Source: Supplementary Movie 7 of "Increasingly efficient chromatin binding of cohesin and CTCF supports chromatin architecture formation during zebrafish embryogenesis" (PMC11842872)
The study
The authors track single molecules of the cohesin subunit Rad21 and of CTCF in live zebrafish embryos at several early stages, to measure how they bind chromatin and move.

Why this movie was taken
It is an example of the short-bound class at the 64-cell stage. A wild-type (WIK) embryo was injected with mRNA for HaloTag-Rad21 (dye JF549) and the nuclear membrane marker eGFP-Lap2β. Left: single HT-Rad21 molecules. Right: Lap2β in the same nucleus. Reflected light-sheet microscopy, one plane, short TACO scheme: single detection frames separated by dark times, alternating with runs of ten images 11.7 ms apart, so frames are not evenly spaced in time. Only tracks meeting the short definition (surviving one 0.2 s dark time, not detected after the next long one) are shown. The blue and dashed outlines and small blue circles are not explained; probably nuclear outlines and detected spots. Printed clock 0.00 to 42.07 s. Scale bar 5 µm.

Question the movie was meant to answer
How far do HT-Rad21 molecules classed as short-bound move during the continuous intervals at this stage?

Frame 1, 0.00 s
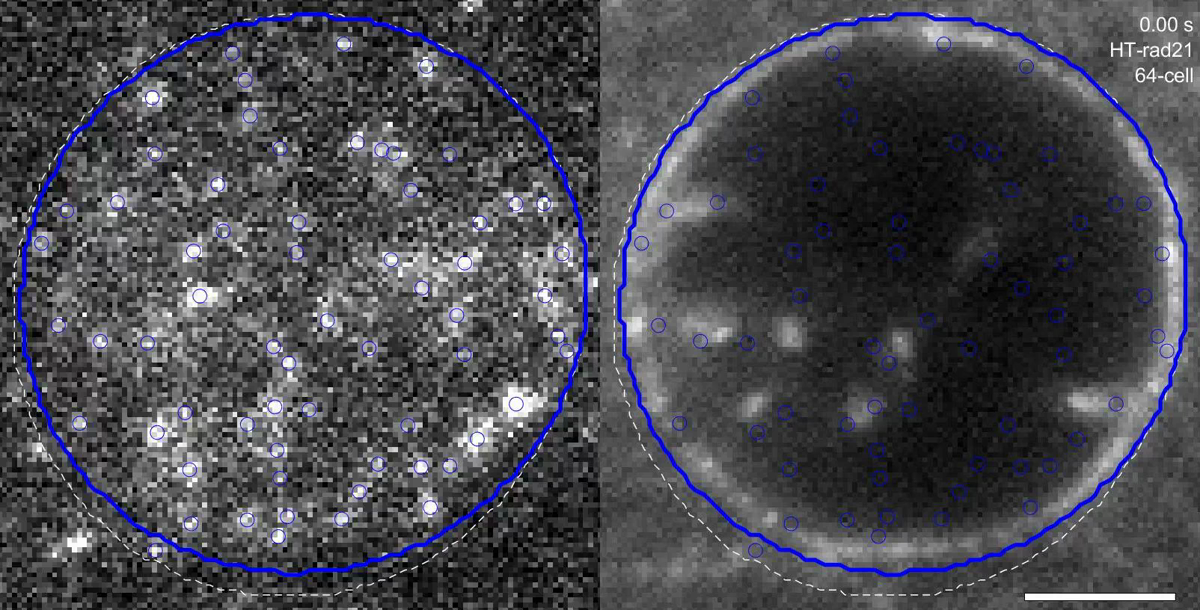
Rad21 is the kleisin subunit that closes cohesin's Smc1-Smc3 ring. In other systems, cohesin is loaded with help from Nipbl, extrudes chromatin loops, holds sister chromatids together after replication, and is released by Wapl. Some encounters with chromatin last only briefly, perhaps failed loading or non-specific contacts. At the 64-cell stage the embryo runs on maternal supplies, before the main wave of genome activation, and its cycles of roughly 15 minutes leave little time to rebuild chromosome structure after each mitosis. The experiment asks how far Rad21 molecules move during such brief binding. A bound molecule should jiggle with its chromatin, while a free one should travel much farther between images.

The cell is in interphase: Lap2β, an inner nuclear membrane protein, forms an essentially continuous rim around a rounded nucleus about 19 µm across. Lap2β patches inside are probably envelope folds or membrane left from fusing karyomeres, the small chromosome-containing nuclei that merge after early divisions. Dozens of HT-Rad21 spots are scattered through the nucleus, over uneven diffuse signal that probably includes fast or out-of-focus molecules. Unlabelled Rad21 is invisible here. No tracks are drawn yet, so this single frame cannot separate bound from passing molecules.

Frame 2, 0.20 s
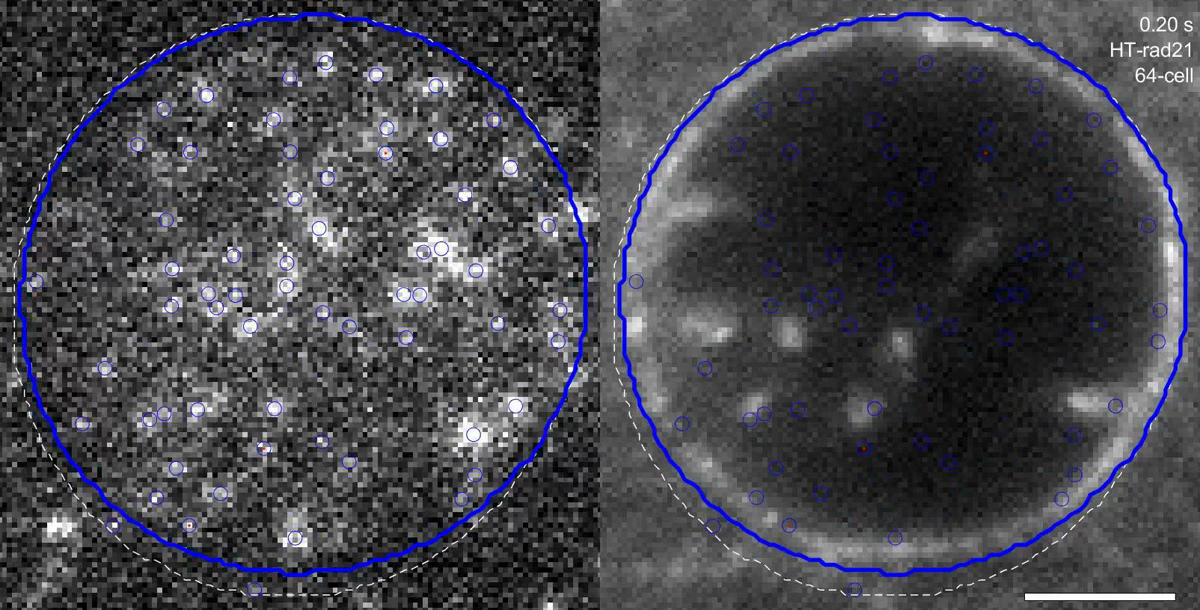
Most of the Rad21 molecules caught in the first image were probably diffusing or only touching chromatin: just 19 of 64 spots have a counterpart within 0.5 µm after 0.2 s, and roughly half that many would be expected by chance in so dense a field. A freely diffusing protein of a few µm²/s would cover one to two micrometres in that gap or leave the thin focal plane. Bleaching, blinking or noise could explain some losses, but many new spots have also appeared, which fits exchange of molecules.

Three molecules now carry a dot, probably marking short-bound tracks. Two lie within about 0.1-0.2 µm of a spot in the first image, as expected if they stayed on chromatin through the dark time; the third has its nearest earlier spot about 0.5 µm away, so its link is less certain. Unmarked Rad21 also holds its place within about 0.1 µm: one spot just above the lower-central marked molecule, one near the lower-left rim, and a bright one beside the right-hand Lap2β patch, which may be longer-bound or clustered protein. Lap2β is the same exposure at both times and cannot report nuclear movement, but spots that stay put argue against a shift of the whole nucleus. No displacement within a continuous run is visible yet.

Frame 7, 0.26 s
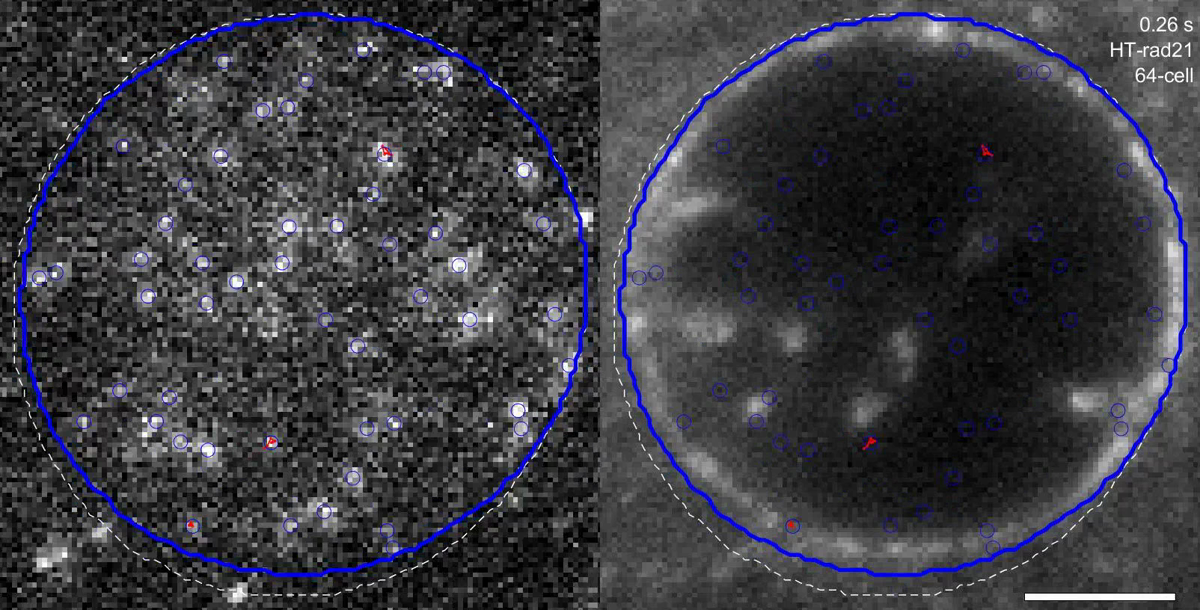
Over these six closely spaced images, the three selected Rad21 molecules behave as if held by chromatin: they jiggle without travelling. The one near the lower nuclear edge is the clearest, staying within about 0.1 µm, so localization error must be small; the other two wander over about 0.45 µm and double back on themselves. A free protein at 3 µm²/s would typically move about 0.85 µm in this 0.06 s, and one at 1.5 µm²/s, the value for free endogenous Rad21 in mouse stem cells (PMC5446243), about 0.6 µm, so binding is likely for the edge molecule and plausible for the others. The selection itself favours slow molecules, however, and release has not yet been shown.

Most unselected spots change from image to image, consistent with diffusing Rad21 crossing the plane. One lower-central spot stays within about 0.1 µm from 0.00 to 0.25 s, then is gone within one image interval. That is the pattern expected of brief binding and release, although bleaching or leaving focus would look the same. The bright spot beside the right-hand Lap2β patch and the dim one near the lower-left rim also remain in place. Lap2β shows the envelope essentially still.

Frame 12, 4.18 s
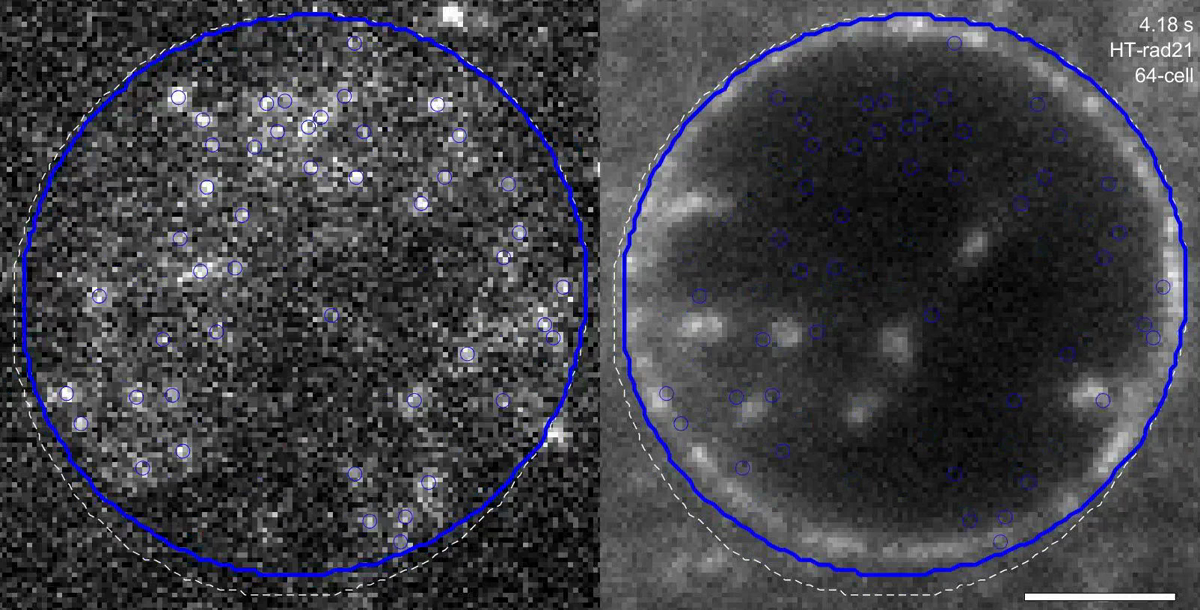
By the end of the continuous run, the short-bound label no longer guarantees that a Rad21 molecule stays put. The upper one keeps jiggling within about 0.5 µm, as could be expected on mobile chromatin. The lower-central track extends to about 1 µm across, and the one at the lower nuclear edge, almost still until 0.28 s, then covers about 1.3 µm in two intervals. The edge molecule may have let go and diffused, which would be binding and release caught within one run, or the tracker may have linked its position to a passing neighbour among these crowded, dim spots.

After the 3.9 s dark time, none of the three remains. Release is plausible, but bleaching or leaving focus would look the same, and disappearance is built into the selection. An unselected molecule near the lower-left rim behaves differently: it stays within about 0.2 µm throughout the run and is still there at 4.18 s. It is probably longer-bound Rad21, which would explain why it was not selected as short-bound. The bright signal beside the right-hand Lap2β patch, held through the run within about 0.4 µm, has instead gone or faded. The Lap2β rim remains intact and in place, while internal membrane patches shift slightly, so the nucleus is still in interphase.

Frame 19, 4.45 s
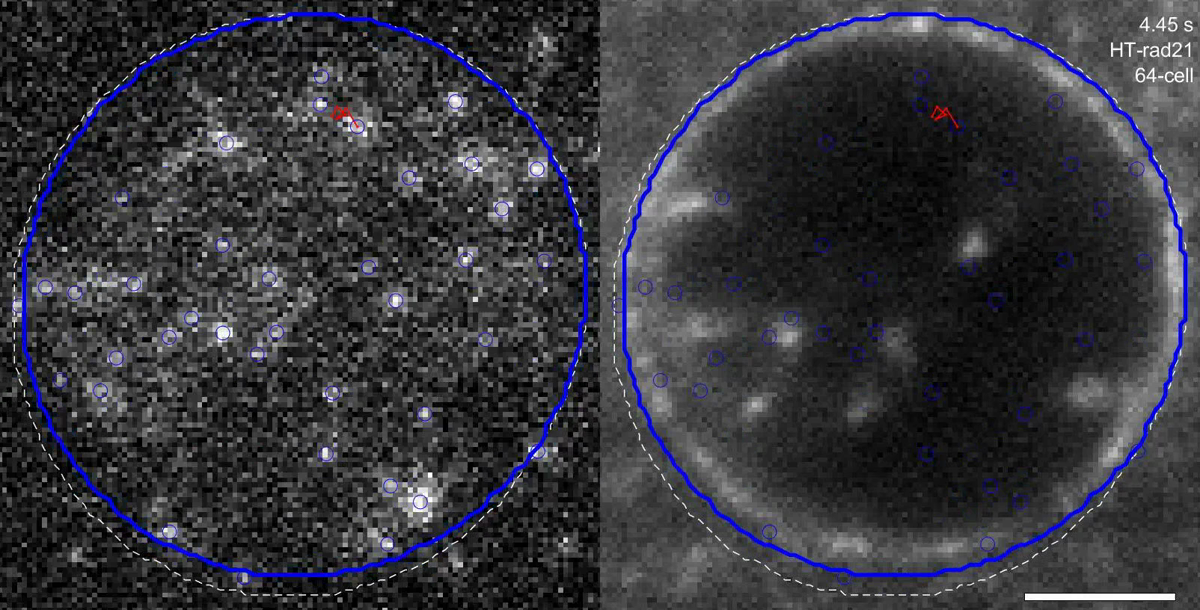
Only one Rad21 molecule qualifies as short-bound in this second continuous run, and its motion is already close to that of free protein. A spot lay about 0.4 µm away before the 0.2 s dark time, although close neighbours make that link uncertain. From 4.38 to 4.43 s the track folds back on itself within roughly 0.5 µm, but by individual steps of up to 0.4-0.5 µm, two to three times those of the upper molecule in the first run and as large as the typical step of a free protein at 3 µm²/s (about 0.4 µm). It then moves about 0.7 µm in the last 11.7 ms, so diffusion, release into diffusion or a link to another molecule are all plausible.

The longer-held Rad21 near the lower-left rim is still in place at 4.38 s and gone at 4.39 s. It occupied one spot for about 4.4 s, long for a molecule merely crossing the plane, and then left by unbinding, bleaching or loss of focus.

The Lap2β rim is intact and has not visibly shifted since 4.18 s; one exposure spans the last images, so it cannot time movement between them.

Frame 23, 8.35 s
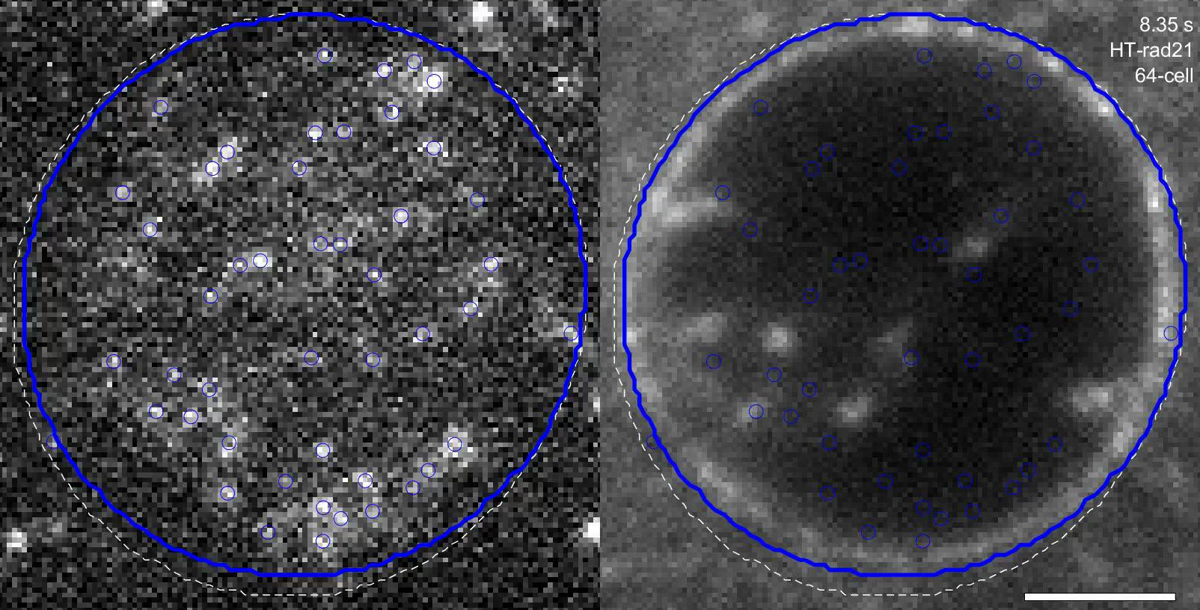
The selected Rad21 molecule slows after its 0.7 µm jump. It moves about 0.4 µm to 4.46 s, then barely shifts through 4.48 s, ending roughly 1.4 µm from where it started. Free protein at 3 µm²/s would typically cover about 1.1 µm in that time, so the track as a whole does not require chromatin binding, even though it begins with some doubling back. The final pause could be a hop onto a nearby chromatin site, or the tracker may have passed to a neighbour that was already slow. After 3.9 s it is gone, as the selection requires, and no new track has begun.

Some unselected Rad21 also looks held: two lower-central spots stay within about 0.4-0.5 µm over the last four images. One has a counterpart at about 0.5 µm after the dark time, but more than one spot in ten would have so near a neighbour by chance, so this is no evidence of longer binding. Most of the rest have turned over.

Lap2β shows the nucleus intact and in place.

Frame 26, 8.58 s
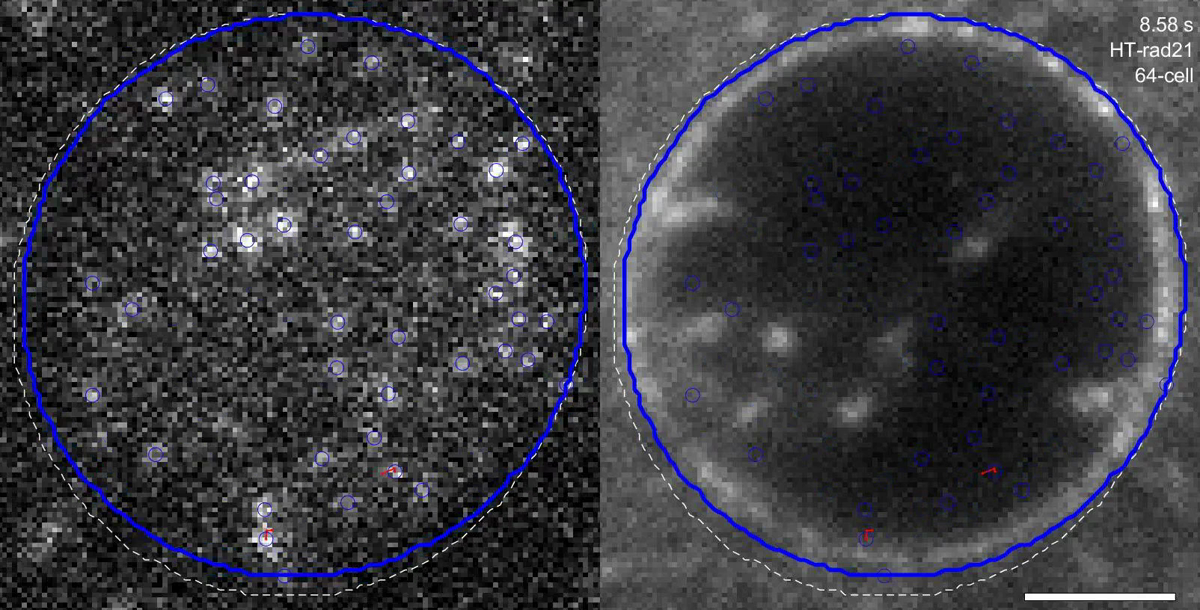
Two new Rad21 molecules now qualify as short-bound, and the one nearest the lower nuclear rim is the better candidate for being held by chromatin. It lies about 0.15-0.2 µm from a spot seen before the 0.2 s dark time, and its next two steps keep it within about 0.4 µm, although free protein could do the same over so short a time. The other is less certain: its nearest earlier spot is about 0.65 µm away, near enough for about one unrelated spot in five, and it moves about 0.4 µm in the first 11.7 ms, as far as a free protein would, then barely shifts. It may be settling on chromatin, or two molecules may have been linked.

The rest of the population has largely exchanged across 0.2 s: hardly any spot keeps its place more often than chance allows, in contrast with the several that did so at the start of the recording. Bound Rad21 is therefore a small minority of what is detected here. The Lap2β rim is unchanged.

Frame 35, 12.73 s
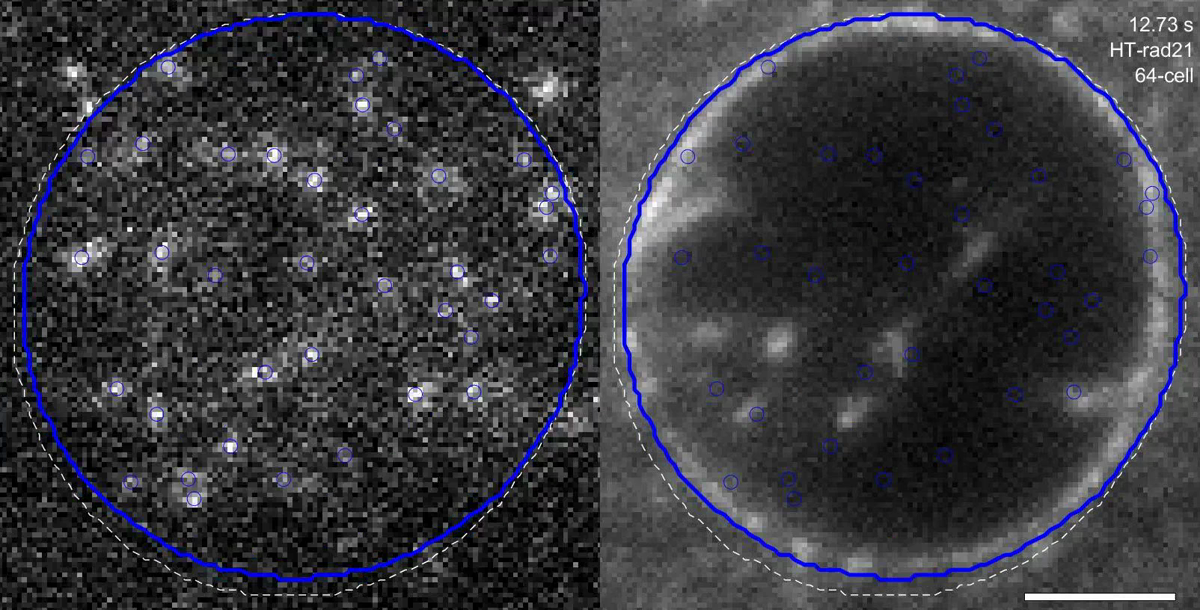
By the end of this run neither selected Rad21 molecule looks held by one chromatin site. Between 8.58 and 8.63 s they move about 1.3 and 1.5 µm, where free protein at 3 µm²/s would typically cover about 0.85 µm, and by 8.66 s the tracks span about 1.8 µm and 1.6 µm. Rad21 may have detached and diffused, or may have been diffusing throughout; with bright neighbours around the rim track, links between different molecules are equally plausible.

Two unselected Rad21 spots behave better as bound molecules: from 8.61 to 8.66 s, one central and one upper-right spot each stay within about 0.3-0.4 µm, where free protein would typically move about 0.75 µm. Neither has a close counterpart after the 3.9 s dark time, in the detection image at 12.53 s, and both selected molecules are also gone, so release, bleaching or loss of focus remain possible.

Lap2β patches inside the nucleus now line up as a longer oblique streak, probably a membrane fold or karyomere seam moving into the plane. The intact rim indicates continuing interphase.

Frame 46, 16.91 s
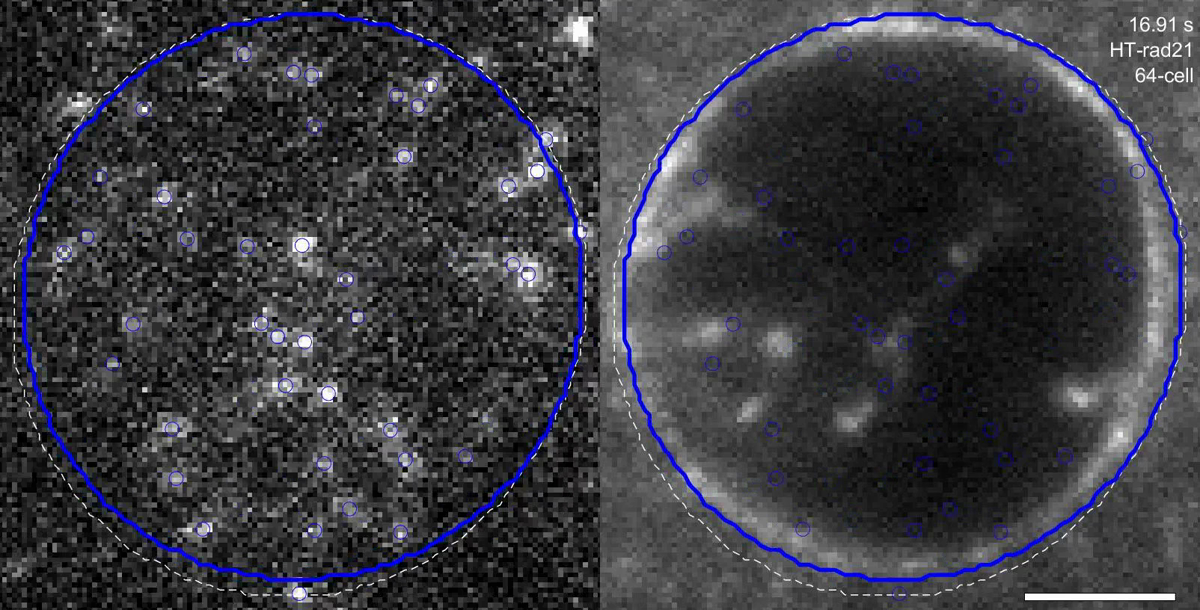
In this run no Rad21 molecule qualifies as short-bound, although some behave as if chromatin holds them. In the right-central nucleus, two unselected spots remain within about 0.5-0.6 µm from 12.78 to 12.83 s, where free protein at 3 µm²/s would typically move about 0.8 µm. They may have bound too recently to survive the 0.2 s dark time, or crowding may have broken their links. After the long dark time, one has a neighbour about 0.3 µm away at 16.71 s, but only some 4% of spots would by chance, and by 16.91 s neither has a counterpart nearby. The first may have been longer-bound and then left, which is a weak case with a single match; the second fits release, bleaching or loss of focus. Most other spots turn over within the run, as expected of diffusing Rad21.

The oblique Lap2β streak has dimmed and shortened by 16.91 s, so that internal membrane probably shifted partly out of plane. The rim stays intact, indicating continuing interphase.

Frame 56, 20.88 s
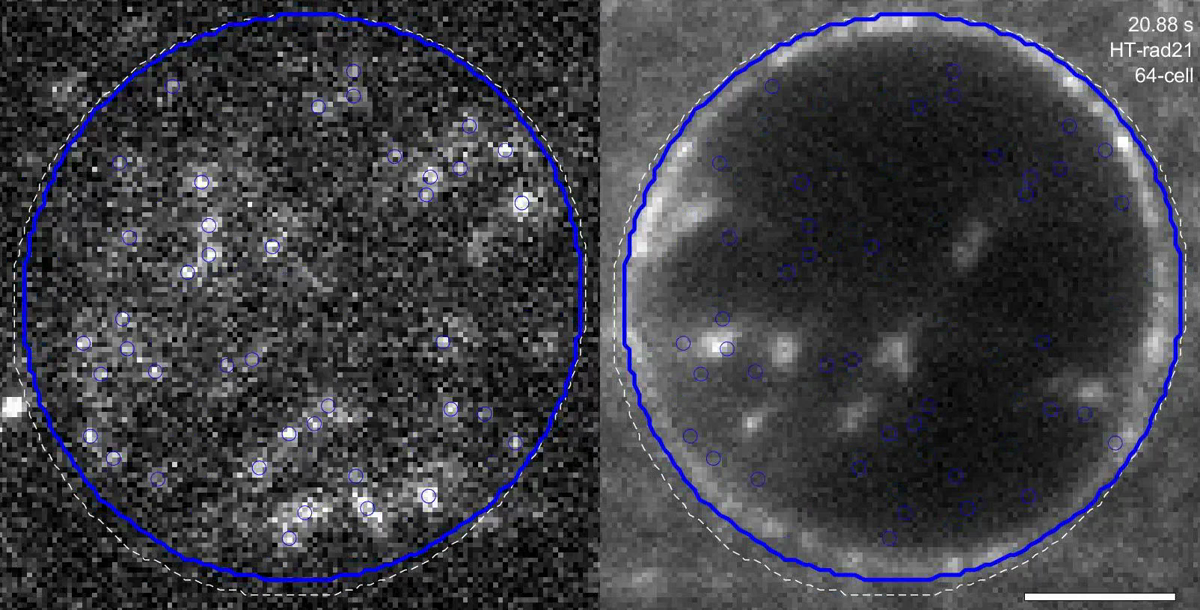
Rad21 keeps exchanging, and this run again shows no molecule qualifying as short-bound; the molecules in view cover a range of mobility. The best evidence for binding is an unselected left-central molecule that is followed through all ten images from 16.91 to 17.01 s within about 0.3 µm, in steps of about 0.1 µm. Free protein at 3 µm²/s would typically move about 1.1 µm. No spot lay near it at 16.71 s, so it probably bound, or came into focus already bound, during the 0.2 s dark time; by this rule it would not count as short-bound. A dim spot just inside the right rim stays within about 0.3 µm from 16.94 to 17.00 s, but persistent haze there makes its localization less certain. A lower-central spot instead wanders about 0.9 µm over the run, close to the 1 µm expected of free protein. None of the three is recognizable at 20.88 s, consistent with release, bleaching or loss of focus.

The oblique Lap2β streak has broken into separate patches, so that membrane probably lies partly out of plane. The intact rim still indicates interphase.

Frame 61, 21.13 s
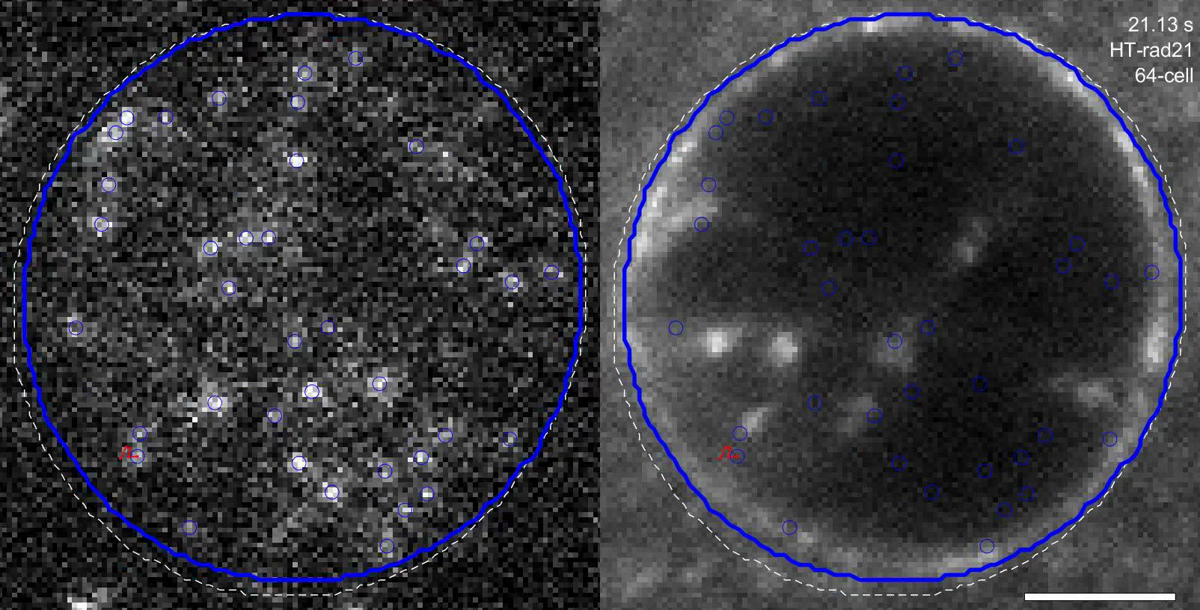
One Rad21 molecule, near the lower-left nuclear rim, now qualifies as short-bound, the first since the run ending near 8.66 s. It lies only about 0.2 µm from a spot seen before the 0.2 s dark time. From 21.08 to 21.13 s it takes steps of roughly 0.15-0.45 µm and partly doubles back, staying within about 0.6 µm. That could be chromatin confinement, but the steps are as large as those of free protein at 3 µm²/s (typically about 0.4 µm), which would move about 0.75 µm over this time, and a second spot lies about 0.7 µm away, so binding is only weakly supported.

Unselected Rad21 again varies. An upper-central molecule with no clear predecessor stays within about 0.5 µm, so it may have just bound. A lower-left-central spot instead drifts about 1.3 µm, more like diffusion. Two bright groups present at 21.08 s break up within 0.05 s, so they are probably passing molecules rather than stable cohesin clusters.

The Lap2β rim remains intact.

